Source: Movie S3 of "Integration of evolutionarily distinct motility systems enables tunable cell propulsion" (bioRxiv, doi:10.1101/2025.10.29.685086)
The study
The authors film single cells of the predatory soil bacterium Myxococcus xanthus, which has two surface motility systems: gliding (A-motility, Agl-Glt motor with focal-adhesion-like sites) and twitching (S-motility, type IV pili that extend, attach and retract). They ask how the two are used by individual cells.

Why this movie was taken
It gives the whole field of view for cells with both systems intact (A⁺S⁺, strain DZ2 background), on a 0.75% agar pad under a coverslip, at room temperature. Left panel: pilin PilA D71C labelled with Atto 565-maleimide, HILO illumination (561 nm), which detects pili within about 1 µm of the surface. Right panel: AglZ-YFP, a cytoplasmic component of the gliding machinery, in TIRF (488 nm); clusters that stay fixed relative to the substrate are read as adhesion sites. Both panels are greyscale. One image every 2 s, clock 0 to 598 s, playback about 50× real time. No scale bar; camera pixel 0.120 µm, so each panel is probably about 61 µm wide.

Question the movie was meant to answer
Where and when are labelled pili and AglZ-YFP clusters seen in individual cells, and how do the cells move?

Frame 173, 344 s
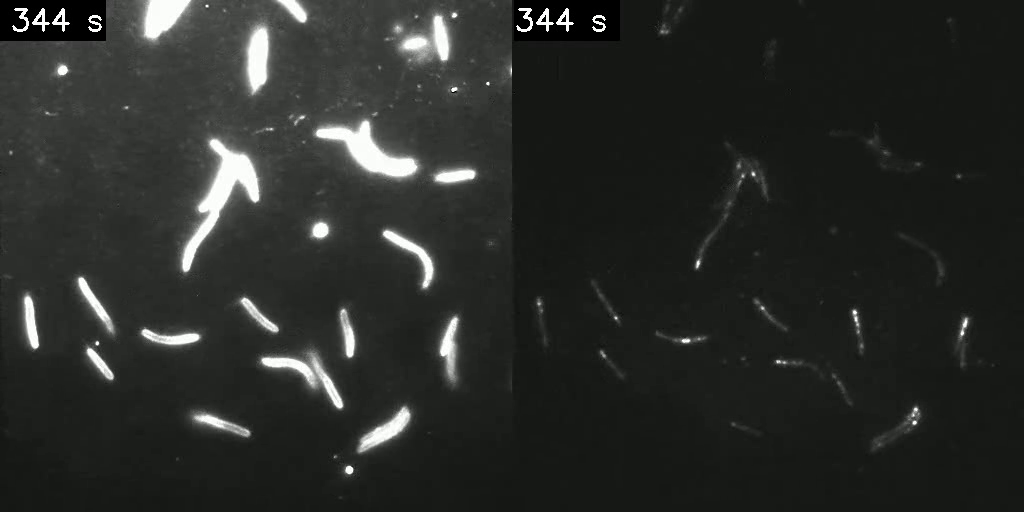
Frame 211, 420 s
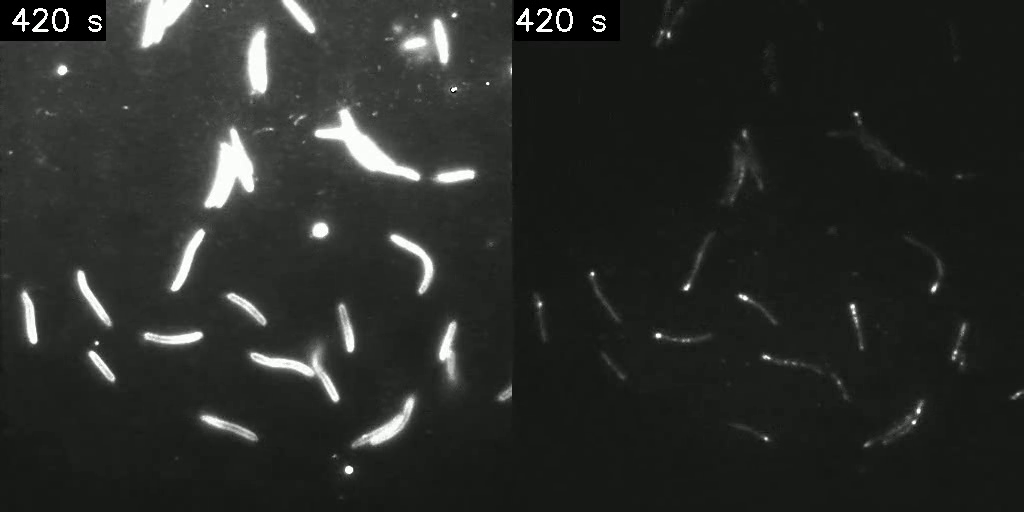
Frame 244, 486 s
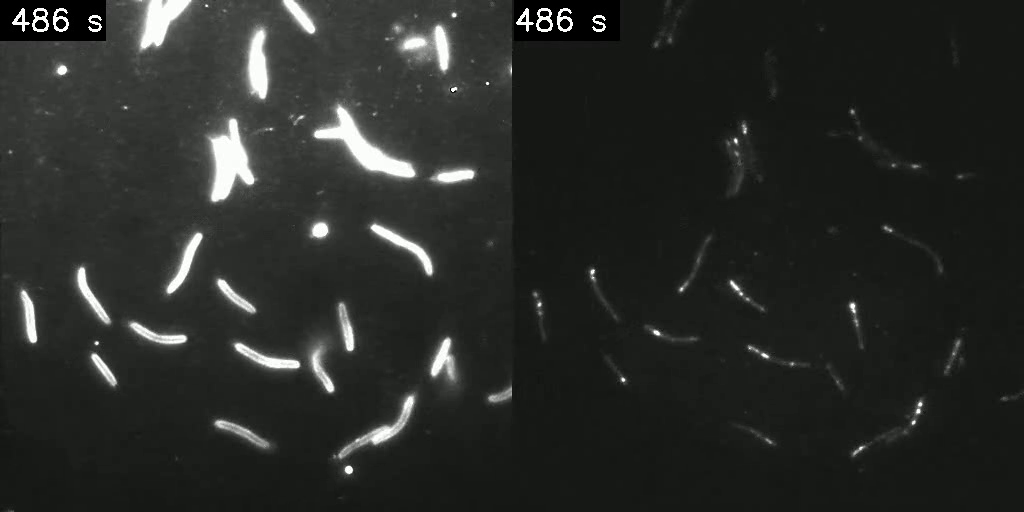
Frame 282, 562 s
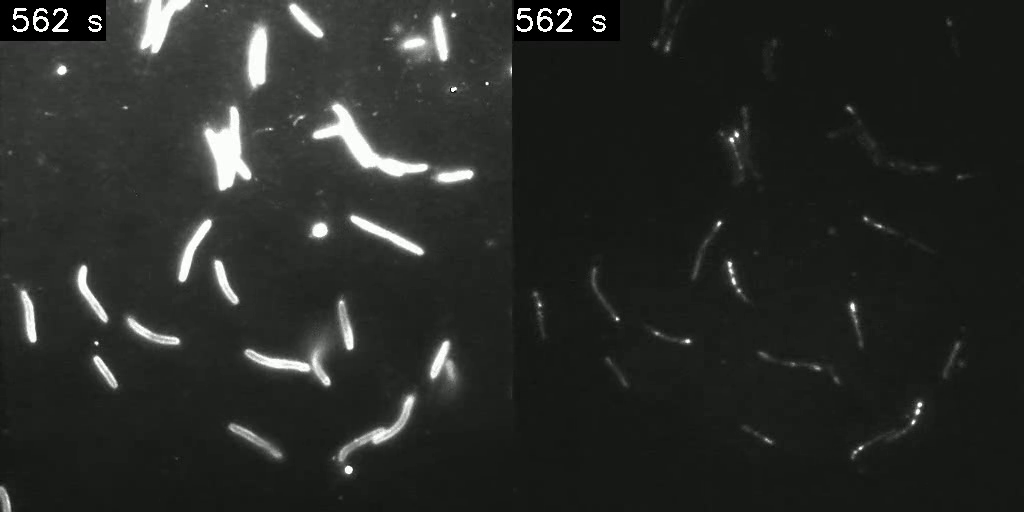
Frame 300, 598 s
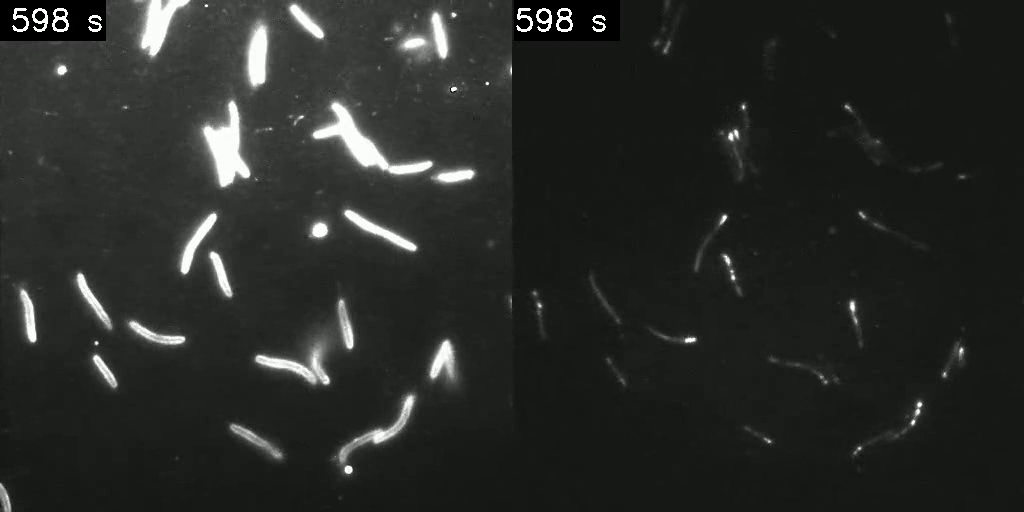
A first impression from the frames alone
AglZ relocation and the start of movement occur in either order, with a possible cell-specific habit. Seen: the horizontal cell gains AglZ at the new pole about 20–35 s before it moves, near 200, 420 and 562 s. The bent rod, the sinuous cell and the rod below the central cluster start about 10–40 s before their new front is bright. The horizontal cell repeats the same order each time. Inference: visible polar accumulation may not be the step that switches force direction, or some cells are held by adhesion or friction after repolarising. Dim AglZ below detection could make movement look early.

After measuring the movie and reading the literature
Reversing bacteria can move before their front brightens
In 14 direction changes by six gliding bacteria, the visible build-up of a gliding-machine protein at the new front began before movement in five and after it in nine, so it is not tightly timed to the start of movement.

Myxococcus xanthus reverses by exchanging its front and rear, and the gliding protein AglZ leaves the old front and collects at the new one. The first reader saw that the bright new front sometimes precedes movement and sometimes follows it.

Two things were not testable. No reversing cell without pili was available, and neither pili, cell height nor another motor protein could be read at these reversals. What drives the early movement is therefore open.

The order itself is measured. In 14 reversals of six cells in this one field, the new-pole rise came before movement in 5 and after it in 9, in 7 of these by at least 10 s. The horizontal cell brightens 26, 20 and 26 s before it moves. The sinuous cell lags by 10, 4 and 30 s, the rod below the central cluster by 28 s, and the bent rod by 14 and 20 s, with one mixed event. In 4 of 14 the old pole is more than twice as bright as the new one when the cell sets off, and in 2 of 14 the cell travels more than 1 um before its new front brightens.

Several measurements go against a strong reading. In 9 of 14 the new pole already averages at or slightly above the old at the start, though often both are dim. The horizontal cell's lead belongs to the very tip and vanishes with a 20 px pole. On the half-rise measure it is the only cell with AglZ first, which keeps a cell-specific order alive (p = 0.04 and 0.08, uncorrected); on the 25% measure two of six cells show both orders. A long pause fits the horizontal cell, but the longest pause of all belongs to a movement-first event of the bent rod, and pause length hardly correlates with order (about -0.11, worked by hand).

Elsewhere, Movie S4 repeats both orders, one cell each. On chitosan (S8), five reversals give two AglZ-first, two near-coincident, one without a rise and none clearly movement-first. The A-S+ cell in S5 barely moves, which weakens but does not exclude pili as the early push.

The paper uses this movie for co-deployment. Reversals are visible in Fig. 1g-h, without a lag. PMC2907295 already describes AglZ dispersal, a pause and reassembly, and reversal without polar oscillation in a mutant. What remains new is modest: loose timing in wild-type cells, with a few starts while AglZ is still at the rear. Pole height in the TIRF field remains a caveat.

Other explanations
1. Stable cell-specific order. For: horizontal cell 3 of 3 AglZ-first; sinuous 3 of 3 and one unlisted cell 2 of 2 movement-first; on half rise the horizontal cell is the only one ever AglZ-first (3 of 3) and the other 11 events, 5 cells, are all positive (+2 to +54 s); permutation p = 0.04 (25%) and 0.08 (half), uncorrected. Against: on 25% rise 2 of 6 cells (bent rod, one unlisted) show both orders; the half-rise lead disappears with a 20 px pole; the test was suggested by the same data. About 0.2: not excluded.

2. Pili start the movement. For: fast first bursts (S4 cell A ~10 px in ~15 s; bent rod and sinuous cell near 60 s). Against: the one A-S+ cell in S5 shows pili but shifts only ~1.7 px in 198 s (text); none resolved at the 6 reversals inspected, where saturated bodies and compression would hide them, so this is not evidence of absence. The paper suggests the A-system helps pilus-based motion. About 0.2, and can coexist with the best explanation.

3. Elastic recoil. For: clusters vanish abruptly near 60 s in several cells. Against: 2 of 14 events travel >1 um with both poles together. About 0.1; could fit short events.

4. Pole lifted out of the TIRF field, or AglZ too dim. For: the basal surface of gliding cells can rise 90-180 nm. Against: new pole at cell-body level, above frame noise (0.4-3.2 units), while the old pole is bright in 4 of 14. About 0.15 as main cause; height was not imaged.

5. Drift, misregistration, bleaching: too small.

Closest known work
NEAREST OPENED: PMC2907295 (keyword passages): at reversal AglZ clusters disperse, then reassemble from the new leading pole, with a depolarised pause; in mglA-Q82L cells reversal occurs without AglZ oscillating between poles. Same: loss then gain, and reversal separable from polar AglZ. Left as new: per-reversal timing in wild-type cells, and 4 of 14 starts with the bright AglZ pole at the rear.

PMC3441718 (keyword passages): polar clusters relocate and the two systems invert synchronously. Differs: loose timing against movement here; synchrony between the two systems was not tested here.

PMC6992375 (keyword passages): height changes in gliding cells, relevant as an artefact.

Seen only as search results: PMC6876712, PMC3420945, PMC7519303. Six searches gave no report of both orders; the original AglZ papers did not appear, so priority is not established.

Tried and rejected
- My first version said S8 shows both orders and that the horizontal cell's order is mainly a long pause. Recheck: S8 has no clear movement-first case, and pause length does not predict order. Both withdrawn.
- Asymmetry zero crossing as the clock: noisy, often undefined.
- Cells 16, 17 and two weak reversals of cell 20 (-8, +18, +38, -40 s) left out of the 14; cells 21 and 23 not usable (merging, dim).
- Pili at the new pole: not resolvable.
- First S8 segmentation failed (3 tracks); second gave 38 tracks, 5 reversals.
- Synchrony by-product: 5 cells turn within 20 s near 46-64 s, p = 0.008, one event added by hand, post hoc; S4 A and B also turn near 55-60 s. Possibly an imaging-start effect; untested. Some of the 14 reversals may thus not be independent.

